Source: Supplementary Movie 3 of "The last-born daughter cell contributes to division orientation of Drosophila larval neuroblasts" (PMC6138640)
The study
The authors film neural stem cells (neuroblasts) in cultured whole brains dissected from early third-instar Drosophila larvae. Neuroblasts divide repeatedly, each time producing a smaller daughter, the ganglion mother cell (GMC). Using live imaging, laser ablation and genetics, the authors ask what sets the orientation of successive divisions.

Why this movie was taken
It is a short, fast recording around one laser ablation, made to look at the immediate physical effects of the cut. The target is the last-born GMC of a neuroblast, hit with a two-photon laser (800 nm, target area about 1.4 × 1.4 µm). Worniu-GAL4 drives PH::GFP, a plasma membrane marker, in neuroblasts and their progeny; it is shown in grey, in a single panel. The printed clock is in seconds, from -2.20 s to 37.40 s, with ablation at 0 s, marked by a red lightning symbol according to the description. No label in the first or last frame identifies the neuroblast or the GMC. Scale bar 5 µm.

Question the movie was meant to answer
What, if anything, happens to the neuroblast in the seconds after its last daughter cell is targeted by the laser?

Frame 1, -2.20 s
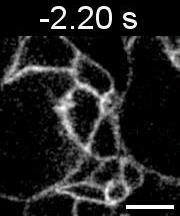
This is a neural stem cell lineage in the larval brain, still intact two seconds before the laser fires. A neuroblast divides asymmetrically: it keeps most of its volume and polarity machinery, and buds off a small GMC that normally divides once more to give neurons or glia. Successive GMCs tend to emerge on the same side, so they stay packed as a cluster against their mother, with the last-born one usually touching her directly. The experiment asks whether that contact acts on the neuroblast, and this recording tests whether hitting the GMC has immediate physical effects on her, such as recoil, shape change or leakage.

PH::GFP binds phosphoinositides in the plasma membrane, so it outlines the cells. The large cell, over 10 µm across with a dark, rounded interior, is probably the neuroblast, and the roughly 4 by 7 µm cell pressed against it is probably the last-born GMC; more small cells, likely older progeny, lie behind and beside it. Their shared interface bows about 2 µm into the neuroblast, so the GMC indents its mother. It also carries a bright knot with short projections into both sides. In other recordings from this study, tufts of plasma membrane extensions grow from the neuroblast/GMC interface into the neuroblast, and progeny contacts with filopodial extensions are known from other work [PMC8174105], so the knot is probably such a tuft. Neither cell is rounded up or furrowed, so both are probably in interphase, with continuous outlines where they are in focus.

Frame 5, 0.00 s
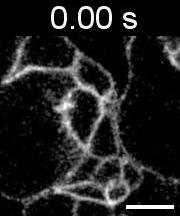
The lineage holds steady up to the nominal moment of ablation: over 2.2 s the probable neuroblast, the probable GMC and the progeny around them keep their shapes and contacts, beyond slight shifts and grain. No cut, bleb or collapse is visible at 0.00 s, so the pulse has either not yet landed or not yet had a visible effect. Membrane tension and cell packing appear balanced on this timescale, giving a baseline against which any abrupt recoil or swelling would stand out.

The bright knot on the shared interface keeps its place and its short projections throughout, and a faint PH::GFP patch persists just inside the large cell beside it. This argues against noise or fast ruffling and fits a stable tuft of membrane extensions at the neuroblast/GMC contact. The patch could be an extension reaching deeper into the neuroblast and cut obliquely by the imaging plane, or an internal membrane.

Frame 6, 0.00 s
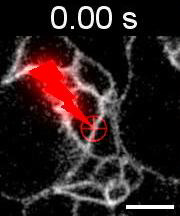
The lineage itself has not changed: the clock still reads 0.00 s, and every membrane not covered by the added symbol matches the previous frame, so there is no injury response to read yet.

The target mark does support the earlier identification. It sits on the small cell pressed against the large one, which makes that cell very probably the last-born GMC and the large cell its mother neuroblast. The aim is at the GMC's far membrane, where it borders a smaller cell behind it, about 2 µm from the neuroblast interface. Two-photon absorption is confined to a small focal volume, so this placement should damage the GMC cortex while sparing the neuroblast's own membrane. Any early movement in the neuroblast would then more likely be transmitted through their contact than caused by a direct hit. The targeted border is probably two apposed membranes, so the cell behind could be injured too.

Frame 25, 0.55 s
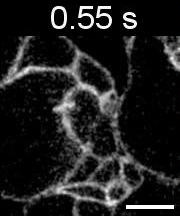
The laser has now hit the lineage, and the damage is local: within 0.55 s the GMC loses most of the PH::GFP border at the aimed spot. The gap runs from the small bright cell profile behind the GMC almost to the lower end of its interface with the neuroblast, so the GMC's interior now appears continuous with the cell behind. Fine, grainy signal rises at once in both spaces, about twofold in the GMC and threefold in the cell behind, while the neuroblast and the progeny cell above the GMC show no lasting rise. This fits membrane torn into fragments or probe released into two wounded, perhaps joined, cytoplasms. Bleaching alone could erase the line but would not add signal to the interiors, so rupture is probable rather than proven. The small profile beside the gap keeps its overall signal.

The neuroblast shows no clear response yet. Its outline stays continuous, and the shared interface keeps its position, curve and knot to within about 0.2 µm, with no obvious recoil or bleb. Only the faint patch inside her, next to the knot, fades by about half. The cut border therefore probably carried little tension that pulled on the neuroblast, although slower effects remain possible.

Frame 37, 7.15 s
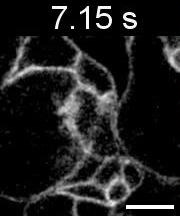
The neuroblast has begun to deform: her contact with the GMC advances into the space the wounded daughter is giving up. Over about 7 s the neuroblast-side edge of the interface moves on average 0.35 µm, and nearly 0.6 µm around the knot, toward the wound, so the indentation the GMC made in her becomes shallower. The movement is visible by 2-4 s, when the progeny cluster, the glia-like border and distant cells are still within 0.05 µm, so sample drift does not explain it. It is gradual, unlike the fast recoil expected from a released tense cortex. The GMC is probably losing volume or turgor through the wound and no longer pushes back. Cell interfaces in other embryos curve away from the cell with higher pressure [PMC3254656], so this interface would relax toward the GMC.

The knot spreads into a diffuse patch that enters the GMC, the interface loses its crisp line, and the small profile beside the cut loses its outline. The GMC's dark interior has shrunk to about half, mostly because the interface signal covers it.

The cut border has not returned. The neuroblast's border away from the contact stays continuous, with no bleb or collapse. The PH::GFP haze just inside her, near the lower interface, was there before the pulse and has not grown, so it is probably membrane seen obliquely rather than leaked probe.

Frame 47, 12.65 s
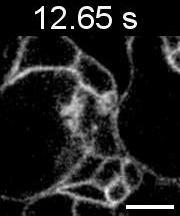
The neuroblast keeps bulging toward the injured GMC, with no second abrupt event. Her side of the interface has now moved about 0.7 µm on average since the pulse, and close to 1 µm at its upper end, so the contact that bowed into her is becoming nearly straight. The GMC's dark interior falls to under 40% of its starting area as the interface patch advances into it, and its roof against the neighbouring progeny cell flattens. A GMC losing volume while its mother and neighbours press in would produce this. The lower half of the interface thins into a grainy, broken zone, while the upper patch stays bright but broad, so membrane there is probably tilting or wrinkling. A small PH::GFP spot inside the GMC could be a membrane fragment or vesicle. The cut border remains missing, so there is no sign of resealing along it.

The small profile beside the cut shows a faint rounded outline again from about 8 s, so its earlier loss of outline was probably not permanent collapse.

The neuroblast's border elsewhere stays continuous. Its far upper part has sunk inward by only 0.1-0.2 µm, which could be part of the same shape change or slow drift. The haze beside the lower interface stays at its level from before the pulse, and the rest of her interior stays dark, so there is no sign of probe entering her cytoplasm.

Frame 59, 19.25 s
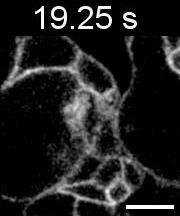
The neuroblast continues to move into the collapsing GMC, now more slowly, and the membranes around the GMC's upper half are closing in on it. Her side of the interface gains another 0.2 µm or so, while the leading edge of the PH::GFP patch advances by roughly half a micron. The small profile beside the cut spreads diffusely toward it, leaving only a narrow dark cleft between them, and only about a fifth of the GMC's dark interior is left. The neuroblast probably fills the room left by the shrinking GMC while slack interface membrane folds or tilts. Lower down, the isolated spot gives way to irregular strands, perhaps wrinkled membrane or fragments, and the strip along the lost border becomes brighter again from about 16 s, without a continuous line yet.

The neuroblast shows no bleb or rupture, and most of her interior stays dark. Away from the contact her border is continuous, but its far upper part sinks about 0.3 µm inward, as if her shape were readjusting while she bulges at the contact. A distant cell outline shifts by a similar amount, so slow drift could account for that part; it was still steady when the interface began to move. Her border with the progeny cell just below the GMC becomes broader and fainter, so tilting may extend slightly beyond the wounded contact.

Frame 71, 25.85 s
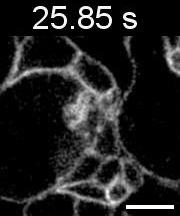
The neuroblast's advance is slowing as the GMC is nearly closed out. Her side of the interface reaches about 1 µm on average from its starting line, and the PH::GFP patch there condenses into a rounded lobe about 2-3 µm across. The dark cleft that separated it from the small profile beside the cut largely fills with signal, and less than a tenth of the GMC's dark interior remains. Folded membrane from both sides is probably converging, or tilting into the focal plane, as the GMC loses volume. The lobe sits where the knot was and moves with the interface, so it is probably the tuft of extensions together with crumpled contact membrane.

Below, the beads and strands form a traceable, beaded line running from the small profile toward the lower contact, a few tenths of a micron behind the course of the lost border, so the cell behind is outlined again. This could be early re-formation of a boundary, or GMC and neuroblast membrane packed down against that cell.

The neuroblast's border elsewhere stays continuous, without bleb or rupture, and most of her interior remains dark. The junction where her arc meets two upper neighbours shifts gradually by up to half a micron, and the kink where the GMC's corner met the adjoining edge straightens out. Loss of support from the collapsing GMC would explain the straightening, though slow settling or focus drift may contribute.

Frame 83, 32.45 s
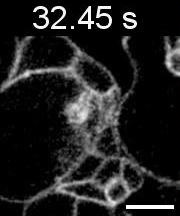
The deformation is levelling off: over these 6.6 s the neuroblast's side of the contact gains only about 0.1 µm, and almost none of the GMC's dark interior is left to fill. The PH::GFP lobe at the contact flickers in outline and ends slightly more compact, while grainy signal persists between it and the small profile by the cut. Most of the lost volume or turgor has probably already gone, leaving crumpled membrane with the neuroblast resting against it.

The line below varies in sharpness but persists as a band, and it keeps enclosing a dark space about 2 µm wide against the far border, in the place of the cell behind. That cell therefore appears bounded again on the GMC side. Whether its membrane has resealed or collapsed GMC membrane is pressed against it cannot be told from this marker.

The neuroblast's border away from the contact stays continuous and her interior mostly dark, with the haze near the contact unchanged. The edge above her junction tilts slightly back and forth. A small cell well away from the wound gradually appears rounder and its outline has shifted by nearly half a micron, so slow drift in the tissue or the focus probably accounts for part of these late, subtle changes.

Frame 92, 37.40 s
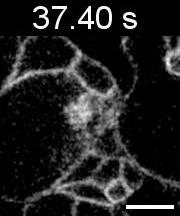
The lineage has settled into a nearly steady state: the neuroblast holds her new shape and the GMC shows no further directional collapse over these 5 s. The PH::GFP lobe at their contact stays in place, its edge fluctuating. Below it, the dark, tapered profile of the cell behind remains bounded on the GMC side, with an edge that is sharper in some frames than in others. So a band of membrane persists near the lost border, without proof that it is a resealed one. The neuroblast, the GMC's remains and their neighbours have probably reached a new mechanical balance.

No bleb or shrinkage appears along the neuroblast's border or her junction with the upper neighbours. The extra speckle inside her at the end also appears in distant cells and unlabelled areas, so it is noise rather than probe leaking into her.

Over 37 s, then, the wound is confined to the GMC and probably the cell behind it, but the neuroblast is deformed: her contact side has moved about 1 µm into the space of her collapsed daughter, starting within the first few seconds. This single plane cannot show the full change in volume, or any effects on her cortex, signalling or later division axis.

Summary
In this lineage, the neuroblast buds off small GMCs that stay packed against her, so the last-born GMC can pass contact or mechanical cues directly to its mother. At -2.20 s, PH::GFP outlines both cells continuously; their interface bows about 2 µm into the neuroblast and carries a membrane-rich knot, probably a tuft of membrane extensions. The target mark at 0.00 s lies on the GMC's far border, about 2 µm from the neuroblast. By 0.55 s that border is largely lost, without visible recoil of the neuroblast. Signal rises at once inside the GMC and the cell behind it only, so rupture is more likely than bleaching.

From about 2 to 26 s the neuroblast deforms. Her contact side moves gradually into the GMC, by about 0.35 µm at 7 s, 0.7 µm at 12.65 s and 1 µm at 25.85 s on average, while less than a tenth of the GMC's dark interior remains. The GMC probably loses volume or turgor, and its mother takes up the room. The GMC's roof flattens, and interface signal gathers into a 2-3 µm lobe. From about 26 to 37.40 s the movement levels off. A band of membrane again bounds the cell behind, though resealing is unproven.

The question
In the seconds after the hit, the neuroblast deforms. Her side of the contact advances toward the wound from the first few seconds, half of the shift is reached by about 10 s, and it ends about 1 µm from its starting line (0.8-1.3 µm along the contact). The indentation made by the GMC shrinks from about 2 µm to under 1 µm. The progeny cluster below moves less than 0.1 µm, and distant cells had barely moved when the interface began to shift, so drift does not explain the early change; slow drift of up to half a micron may add to later ones, including the sinking of her far upper border. She shows no rupture, bleb or collapse, and the haze near her contact does not increase, so the movie gives no sign of probe leaking into her. The most likely cause is mechanical: the wounded GMC stops pushing back. Because the interface becomes untraceable in places, a small wound there cannot be excluded. One cell in one plane, without a permeability dye or a later division, cannot show whether her cortex, signalling or division axis changed.

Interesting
First, both of the GMC's curved borders relax toward it: the neuroblast interface straightens, and the roof, slightly domed into the neighbour above at -2.20 s, is almost straight by 12.65 s and bows slightly into the GMC by 37.40 s. The roof change is only a few tenths of a micron. This suggests the GMC had held higher pressure than its neighbours and then lost it, as curvature reports pressure differences between blastomeres in worm embryos [PMC3254656]. I am moderately sure; volumetric imaging with a cytoplasmic marker would test it against drift.

Second, the diffuse lobe forms where the bright knot stood and moves with the interface. Other recordings from this study show tufts of membrane extensions at this contact, so the lobe could be that tuft coming into the plane as the interface moves, or crumpled interface membrane. My confidence is low to moderate; separately labelled neuroblast and GMC membranes would distinguish these.

Third, the lost border was shared with the cell behind, whose interior gained signal at the same moment as the GMC's, so it was probably wounded or briefly joined to it. Its dark profile is outlined again from about 26 s. Confidence is moderate. A membrane-impermeant dye and longer filming would show which cells leak or survive, and ablating that cell alone would test whether it contributes to later effects.

